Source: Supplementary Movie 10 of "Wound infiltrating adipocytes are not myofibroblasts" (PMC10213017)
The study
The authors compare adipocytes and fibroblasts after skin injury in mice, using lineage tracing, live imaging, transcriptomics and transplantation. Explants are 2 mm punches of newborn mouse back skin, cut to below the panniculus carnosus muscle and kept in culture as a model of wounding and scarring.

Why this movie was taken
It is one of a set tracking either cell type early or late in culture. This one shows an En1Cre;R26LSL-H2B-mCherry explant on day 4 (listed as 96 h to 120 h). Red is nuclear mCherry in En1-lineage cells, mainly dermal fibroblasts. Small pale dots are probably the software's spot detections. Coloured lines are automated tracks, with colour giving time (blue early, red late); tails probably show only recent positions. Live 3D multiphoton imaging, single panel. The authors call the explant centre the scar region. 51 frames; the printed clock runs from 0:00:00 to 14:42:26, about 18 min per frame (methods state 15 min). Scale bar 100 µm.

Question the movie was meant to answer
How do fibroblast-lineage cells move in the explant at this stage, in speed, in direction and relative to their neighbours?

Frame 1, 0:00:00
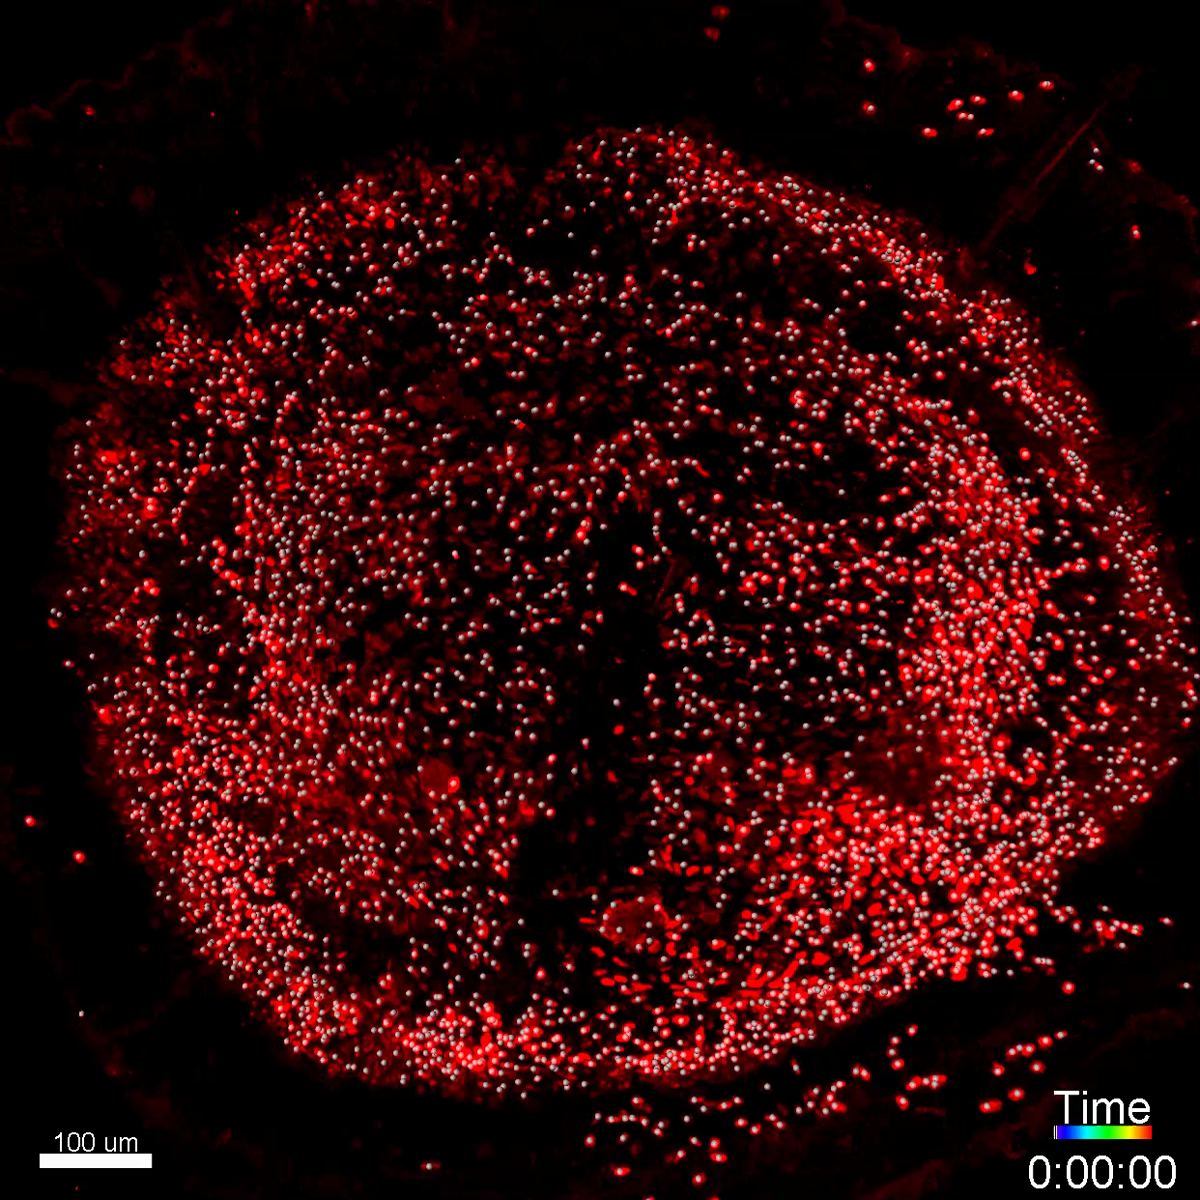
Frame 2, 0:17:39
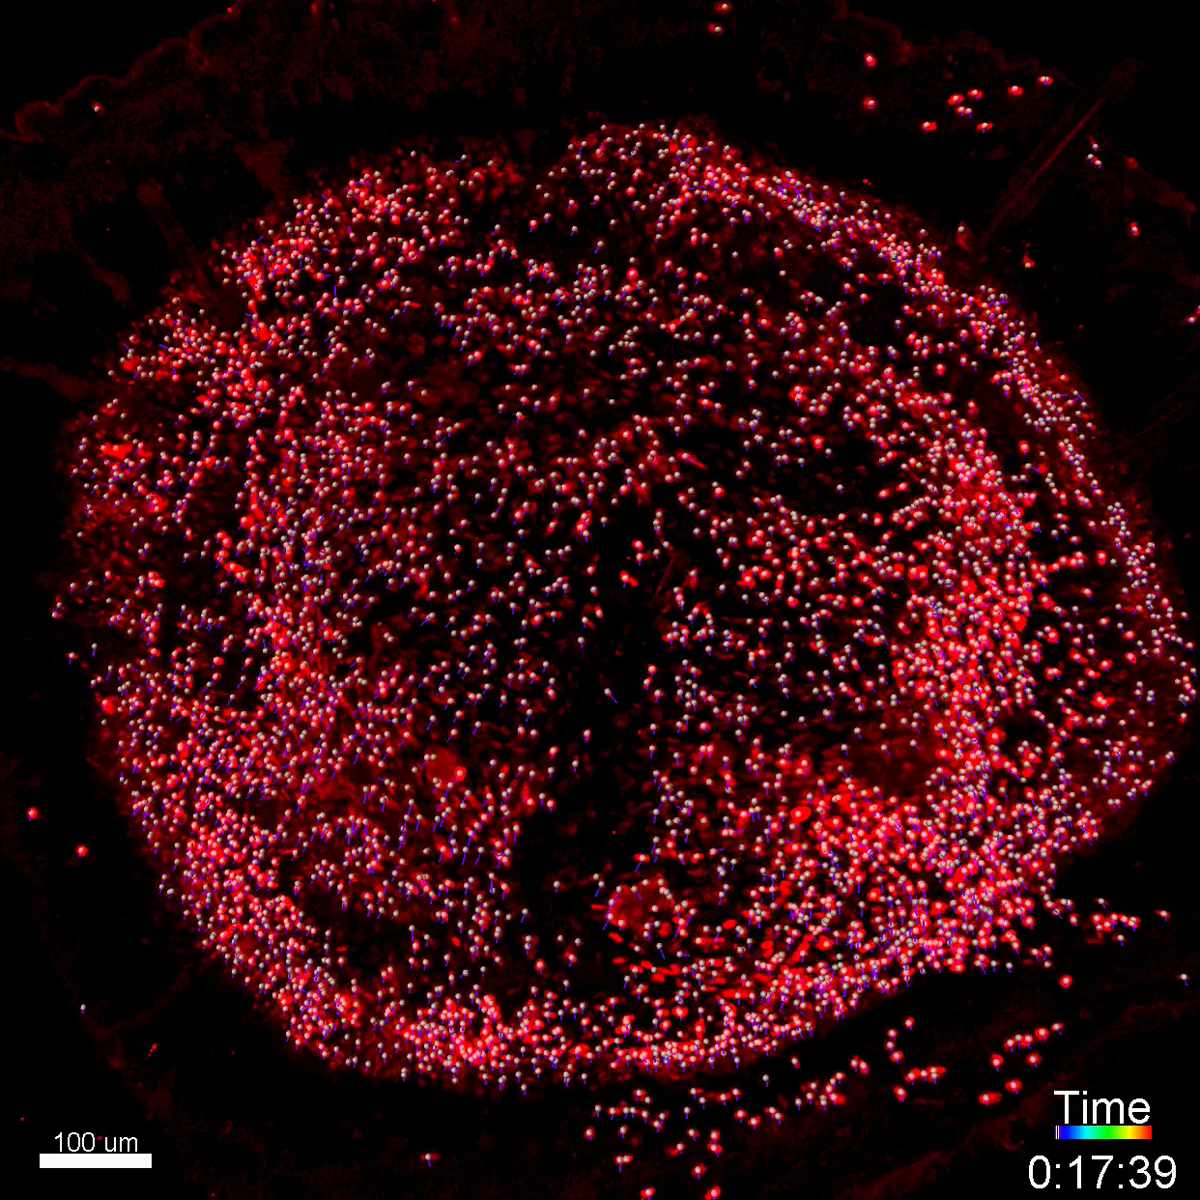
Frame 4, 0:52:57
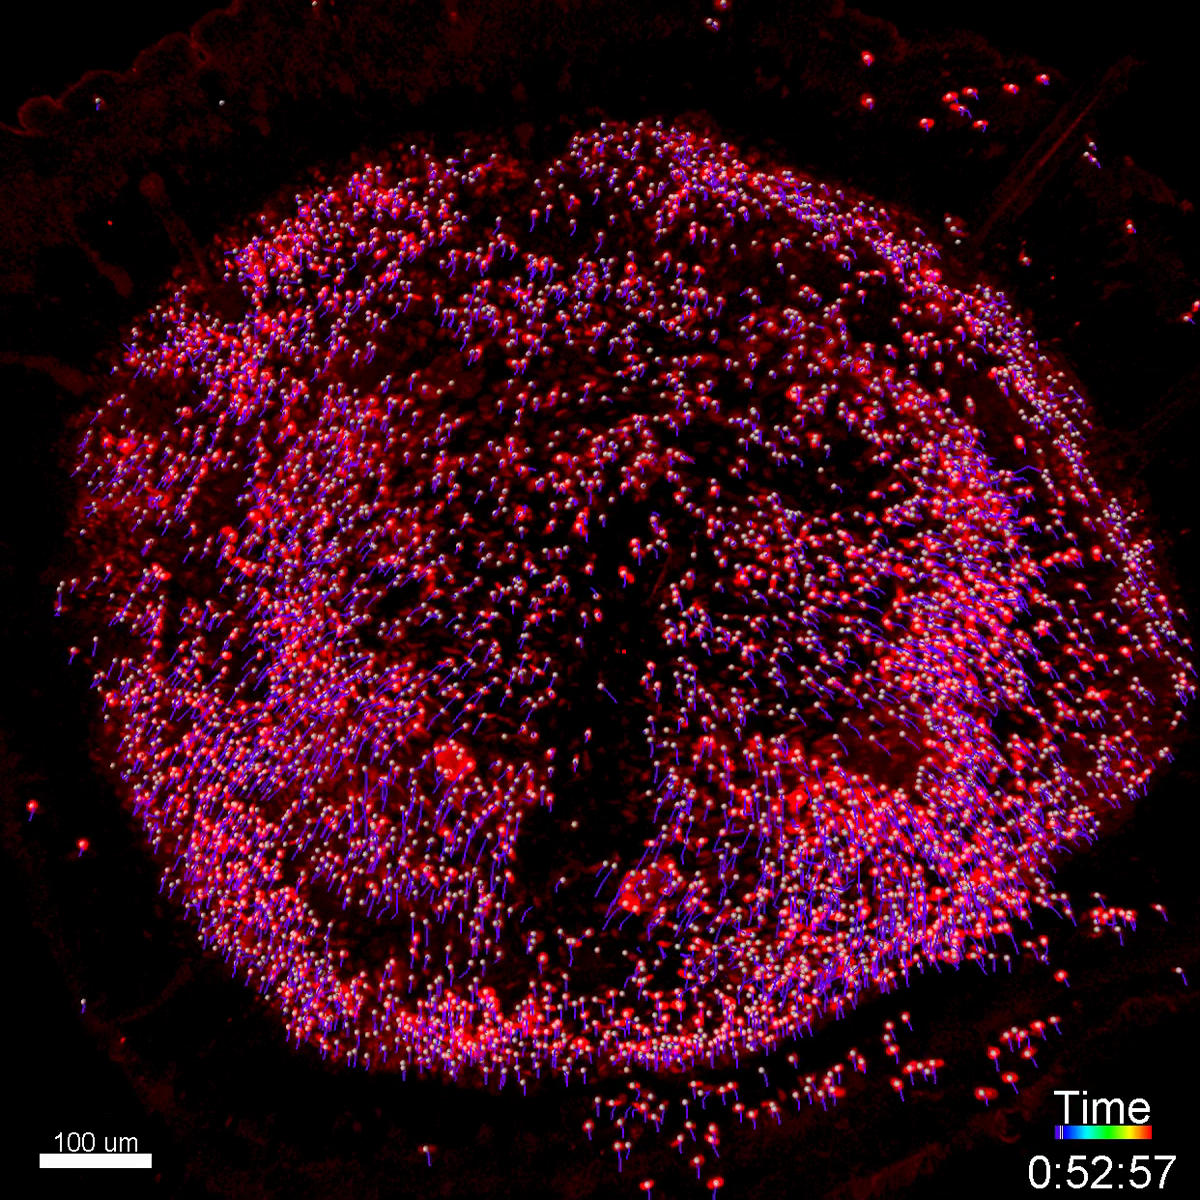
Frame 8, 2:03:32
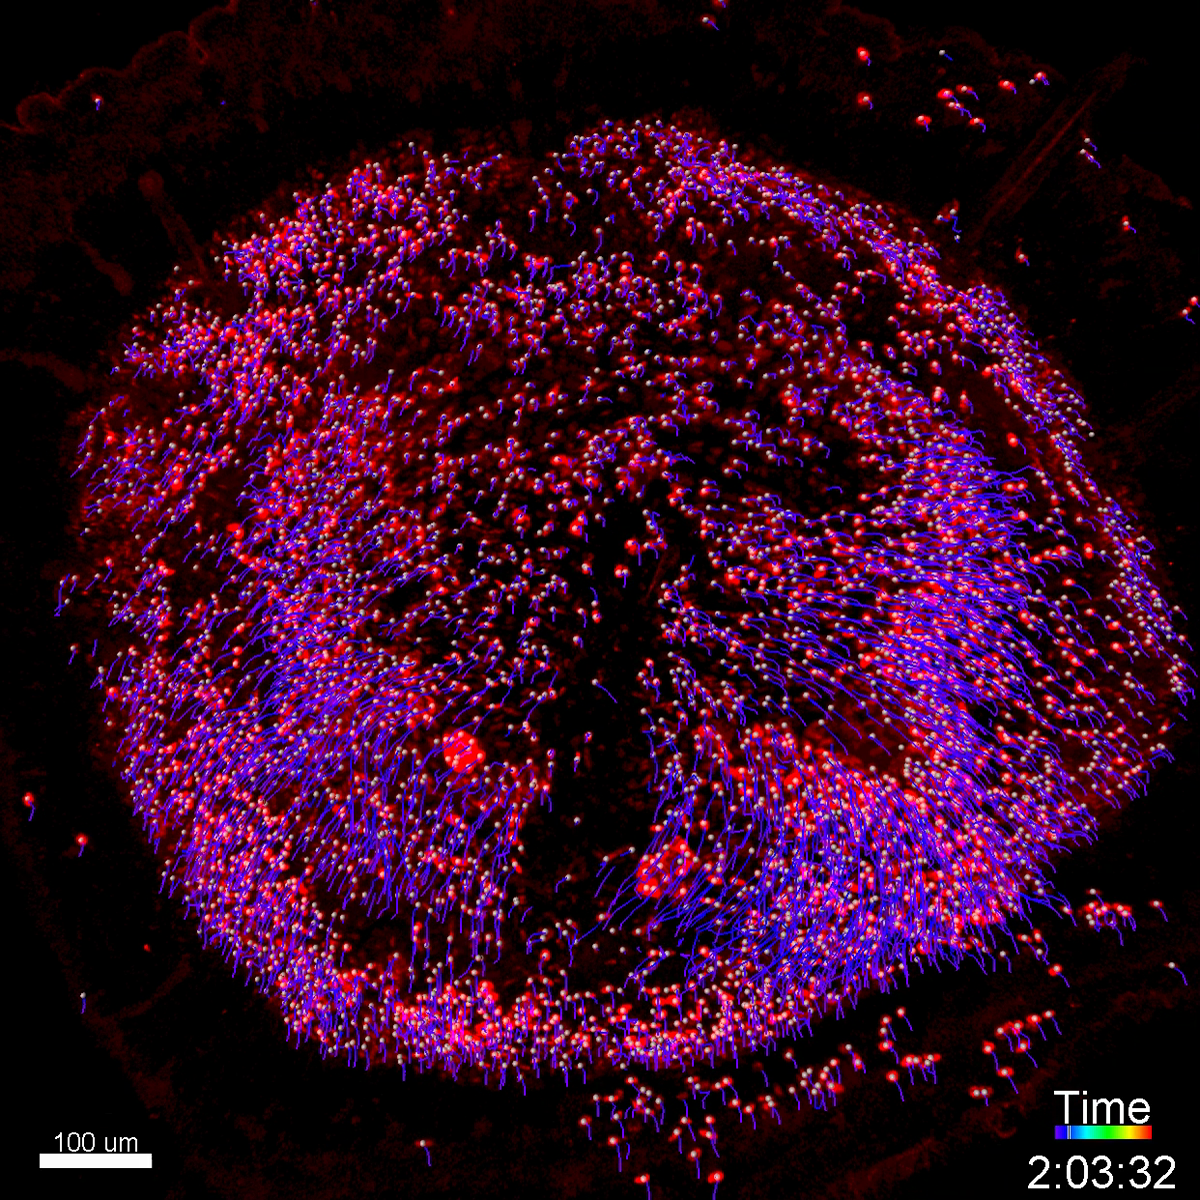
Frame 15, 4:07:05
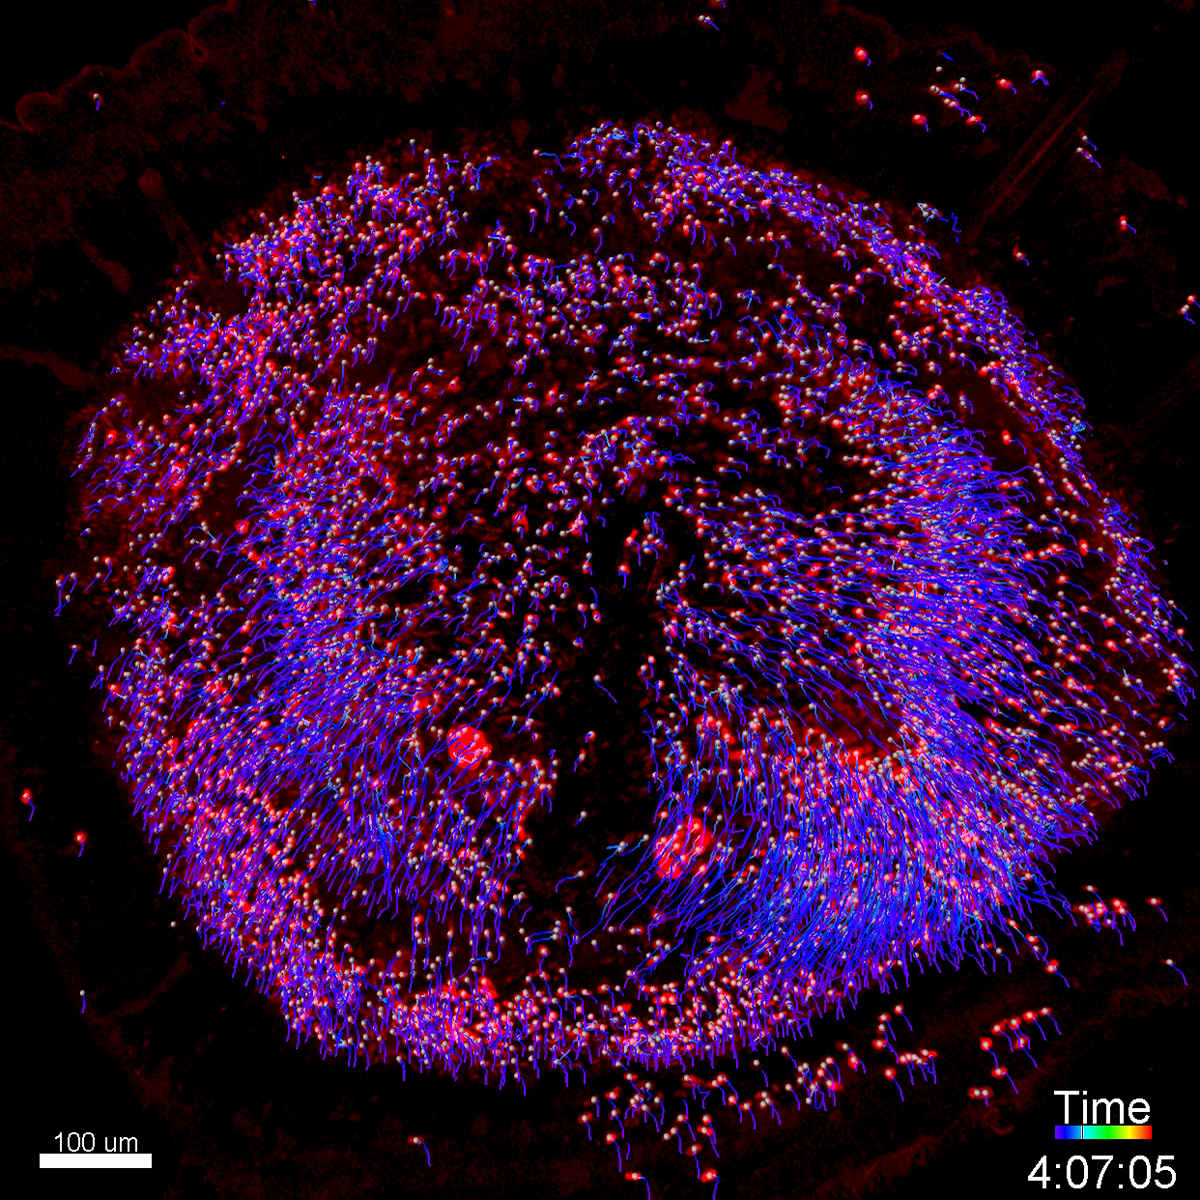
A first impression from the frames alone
Flank flow converges on an off-centre gap, a possible site of folding or ingression. Seen: cells below the gap move up toward it, and cells above and outside it move inward and down along its far side, so long tracks meet at the gap and not at the explant centre. Nuclei pile up in a sharp row on its lower edge. The gap narrows only modestly and stays open for many hours, despite arriving paths of tens of micrometres (part of this being field drift). Inference: tissue is either strongly compacted at this rim or is turning down into depth there. A local sink away from the presumed scar centre would mean the centre is not the only focus of contraction. The gap could be an appendage opening, a fold or a deeper pocket.

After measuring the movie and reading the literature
Moving gap rides inward flow, not a sink
In this one cultured skin disc, the dim gap that fibroblasts seem to pour into is itself carried toward the disc's middle inside a wide zone that shrinks in the flat projected image, with no clear sign of cells vanishing at its edge while the flow is strong.

The finding says that fibroblasts in the lower right flank converge on a dim gap rather than on the explant centre, and that tissue there is compacted or turning down into depth. Depth cannot be tested: the movie is a projection. Everything below concerns one gap in one explant.

The gap exists. It is a hazy, spot-poor island with a bright nuclear row on its lower edge, and it stays open. In its own frame, cells close in from below and above, and a patch around it loses about a third of its projected area by frame 29.

The reading of the flow is not supported. The gap itself travels about 50 px left and 60 px up by frame 28. None of 17 followed cells within 150 px above it moves down in the lab frame; only more distant cells do, after drift subtraction. Drift-corrected flow is slowest 36-58 µm from the explant centroid and 169-218 µm from the gap, in 3 of 3 drift references and with similar values in 12 of 12 bootstraps. This needs drift correction: in raw motion the slowest point is 185 µm from the centroid, though still farther from the gap. The gap's heading is 9 to 29 degrees off the centroid.

Projected compaction is broad. It is strongest on the gap's side, with a weaker left-flank counterpart, and similar belts appear in Movies 8 and 9. The simplest account is that cells slow toward the centre and carry the island with them. In-plane squeezing and doming cannot be told apart. Doming deserves weight, because a supplementary figure shows a day-5 explant as a tall dome.

Loss of cells at the gap edge is not raised while the flow is strong: 57 of 780 links fail in frames 3-28, and a 5% extra loss would have shown. In frames 29-50 the edge has the highest failure of six regions, 56 of 540. Its cause is unknown, and inflow has by then nearly stopped.

The source paper reports collective day-4 migration toward the scar region, citing this movie; no text or panel I saw mentions the gap. The nearest paper, from the same group, reports swarms merging by day 4, movement to the centre and then vertically, dense packing, bending and folding. What remains is a small measured detail, plus an untested chance of a local fold. I score it low.

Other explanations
1. Doming or tilting of the whole layer, shrinking its projection: about 45% as a contributor, compatible with the best explanation. For: Supplementary Fig. 2a shows a day-5 explant (Adipoq reporter) as a tall dome in side view; bending and folding are reported in PMC7648088. Against: nothing direct; z is absent.
2. A local fold at the gap edge: about 10%. For: convergence near the gap is in the strongest 2.4%. Against: the shrinking zone is broad and its peak lies inward of and below the gap.
3. Cells leaving the visible set at the edge: about 5% for frames 3-28, where link failure is not raised. Late frames (29-50) show a modest excess, 56/540, of unknown cause, when there is little inflow. Descent within the imaged stack is not excluded.
4. A second independent contraction focus: about 8%. For: off-centre peak. Against: the gap moves fast in every drift reference tried.
5. Drift: real, about 11-14 px left and 14-22 px up by frame 28 depending on reference; it lengthens lab-frame tracks but cannot make the differential motion.
6. Overpainting: tails lower spot counts mid-movie (3,354 to 2,686), so density trends are weak evidence.

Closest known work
PMC7648088 (opened), nearest: same group, explant model and En1Cre;H2B-mCherry reporter. Several swarms by day 3 merge into one by day 4; peripheral cells move to the centre, then vertically toward the epidermis, densely packed and contracting the skin, with bending and folding. Same: inflow, packing, depth movement and bending. Differs: vertical movement is at the centre, and I saw no local strain map. What is left as new: only the measurement that one dim gap rides in a broad belt of projected shrinkage.
PMC10213017 (source, opened): collective movement toward the scar region; no gap.
PMC10461395, PMC8396603, PMC10665192 (listings only, not opened): fascia mobilisation and contraction.

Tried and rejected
1. A single global affine fit for the convergence point was unstable between intervals (775,809; 723,513; 98,49 px) and was replaced by a slowest-point map, then checked with three drift references and 12 bootstraps.
2. Common-heading score over all points does not separate gap from centroid (0.88, 0.87).
3. Spot density at the lower edge rises (2.3 to 8.0 per 1,000 px²), but the frame-1 window lies partly in the haze and overpainting changes counts.
4. Patch counts: gap plus rim 102 to 85 in frames 3-29, but the quiet top centre also falls, 81 to 59.
5. My first statement that edge loss is never raised was too broad: it holds for frames 3-28, not 29-50.

